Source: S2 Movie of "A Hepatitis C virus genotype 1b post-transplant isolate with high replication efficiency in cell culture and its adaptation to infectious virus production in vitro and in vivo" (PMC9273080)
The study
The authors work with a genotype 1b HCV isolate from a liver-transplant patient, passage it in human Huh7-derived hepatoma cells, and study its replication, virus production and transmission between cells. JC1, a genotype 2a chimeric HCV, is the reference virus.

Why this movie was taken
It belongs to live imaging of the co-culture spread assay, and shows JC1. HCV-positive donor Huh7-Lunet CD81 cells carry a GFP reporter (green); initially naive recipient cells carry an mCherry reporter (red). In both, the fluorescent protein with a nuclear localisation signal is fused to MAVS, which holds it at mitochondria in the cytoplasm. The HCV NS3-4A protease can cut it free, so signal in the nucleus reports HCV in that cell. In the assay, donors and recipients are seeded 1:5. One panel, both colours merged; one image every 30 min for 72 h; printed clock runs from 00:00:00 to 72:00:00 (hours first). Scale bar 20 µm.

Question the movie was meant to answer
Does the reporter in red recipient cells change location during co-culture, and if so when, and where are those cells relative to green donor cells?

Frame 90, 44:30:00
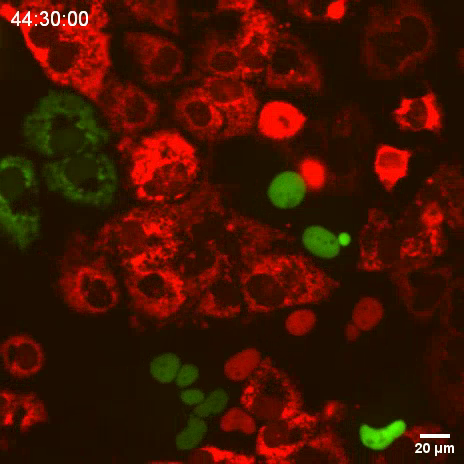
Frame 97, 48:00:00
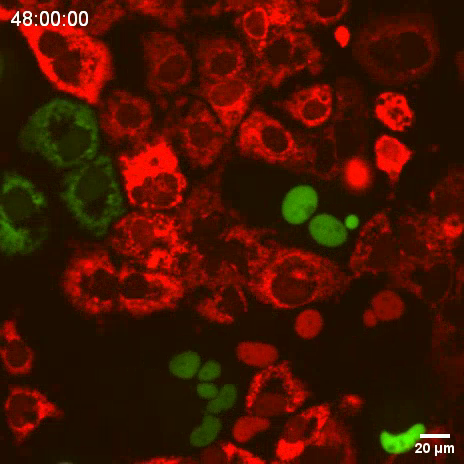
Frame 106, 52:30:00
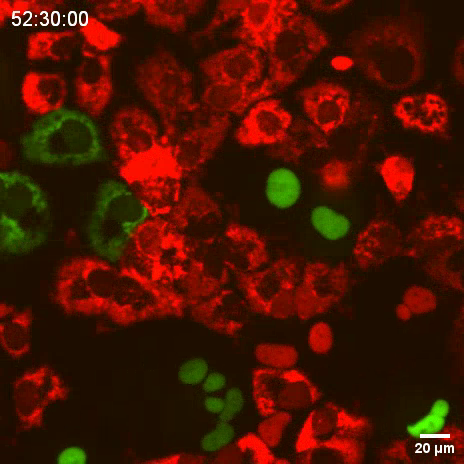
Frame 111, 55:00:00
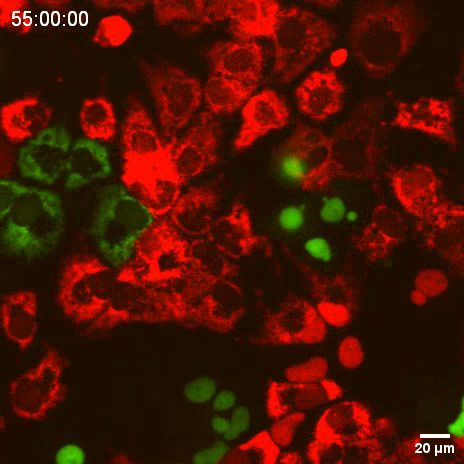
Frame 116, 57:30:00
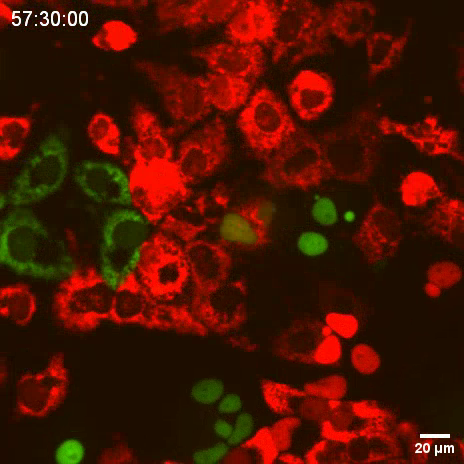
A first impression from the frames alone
The third conversion may be second-generation spread from an already converted recipient. Seen: at about 47-51 h the future third-lineage cell or its daughters lie only about 25-35 µm (judged against the scale bar) from mCherry-filled nuclei of the first lineage. The nearest GFP nucleus is about 55-60 µm from them at onset. The earlier notes measured distance only to GFP donors. The first lineage had been protease-positive for about 29 h by then. Established: infected hepatoma cells release new virus after a delay of roughly this order. Inference: the source could be a recipient, which would make this a transmission chain. The parent's earlier closeness to the bright donor is the competing explanation.

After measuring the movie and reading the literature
Who infected the third cell stays unresolved
A cell that the paper shows as infected by a green donor was also close to an already infected red cell, about ten hours before the donor came equally near, so a two-step infection chain fits this one cell but has not been shown.

What would settle this cannot be done on the movie: there is no entry block, no marked virus and no membrane label. The one test available, a repeat in other movies, came out 0 of 4. This report is about one event.

The cell is the recipient that the paper uses, in S7A Fig, as its JC1 example of cell-to-cell spread from a green donor. I followed it back and asked which protease-positive nuclei were near, and when.

The observation holds. The parent divides at 48.5 h and its daughters fill with mCherry from about 50-51 h. A converted first-lineage nucleus is then 23-25 µm away and the nearest GFP nucleus about 55-60 µm.

That interval says little about source. The authors report at least 16 h between transmission and nuclear signal, and the sisters convert together just after mitosis, so infection most simply preceded about 35 h. Earlier distances matter more. In 12 of 12 frames from 22.5 to 33.5 h the converted recipient lies within 31-49 µm and every detected GFP nucleus beyond 50 µm, one of them only just (50.3 µm). From 34.5 h the bright donor's daughter is also within 50 µm, and at 36.5-39.5 h it is the nearer of the two. So by the authors' 50 µm radius the recipient qualifies about ten hours before the donor, which qualifies only at the shortest reported delay.

A chain is feasible in time: release begins about 18 h after infection in Huh7 cells, and the conversions are about 28 h apart.

Several measurements go against it. Delays up to 48 h allow infection from about 3 h, when dim donors passed at 63-66 µm (9.5-12 h), or by free virus. S3 converts at about 57 h with no earlier positive cell seen. In S4 a neighbour converts about 6-11 h after another, with GFP 104 µm or more away, and in S5 about 4 h after: too soon for a chain, so nearby conversions arise without one. S6C gives a JC1 median donor-to-recipient distance of 38 µm, so a local donor is the usual finding.

Seen: distances, onset and order. Untested: contact, route and source. By eye, the S7A panel labelled 52:00 matches the movie at about 57:00.

Spread over several generations is known (PMC8310333), and the authors admit that the moment of infection is undefined. What is left is that one published example has a second candidate source: recipient about 30%, bright donor about 35%, dim donors or free virus most of the rest.

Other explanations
(1) Bright GFP donor's lower daughter, about 35%. For: within 50 µm from 34.5 h to about 44 h and intermittently to 48 h, minimum 28 µm; the paper assigns it. Against: first within 50 µm only about 16 h before onset, the shortest delay the paper reports; a recipient beside the undivided donor at 7-20 h, and cells under its lower daughter at 25-30 h, are not seen to convert while visible (by eye, not tracked to the end). (2) Dim GFP pair as an early common source, about 15%. For: P3 passed 63-66 µm from it at 9.5-12 h while L1's precursor sat beside it. Against: outside 50 µm. (3) Free virus or an unseen source, about 18%. For: S3 converts without a visible donor, a S4 cell converts with GFP 104 µm or more away, JC1 titre is high (S6A). Against: visible sources are near. (4) Bleed-through or mitotic leakage, under 2%: both nuclei stay filled to 72 h.

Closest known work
Nearest: PMC8310333 (opened). HCV in Huh7: RNA replication from about 9 h, release from about 18 h, newly infected cells become sources in its model. Same: second-generation spread on this timescale. Differs: fixed foci and a model, no live lineage. What is left as new is only that one live example, published as donor-to-recipient, has a converted recipient as an equally placed candidate source. PMC13252043 (opened, preprint): cites models in which each infected focus cell can infect others; no live imaging in passages read. PMC4352851 (opened): NS3-4A live reporter, donor co-culture read at 72 h. PMC12197577 (opened, review): MAVS-cleavage reporters, no generation tracking in passages read. PMC2885024 (abstract only): co-culture transmission without CD81.

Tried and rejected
Closeness at 47-51 h as evidence of source: rejected, later than the reporter delay allows. Onset at 51 h as too late for a first-generation event: rejected, S3 first converts at about 57 h. S4's second conversion as a repeat: rejected, gap about 6-11 h. Gap between cells along the connecting line: only a proxy, since converted cells have dark cytoplasm. Early filling of the parent nucleus: absolute signal rises 54 to 78 (40.5-48 h) but the ratio to the ring stays at 0.36-0.48, so not counted. Dropped from the first version: the general claim that donor-only distance analysis credits second-generation events to donors; n = 1 does not support it.

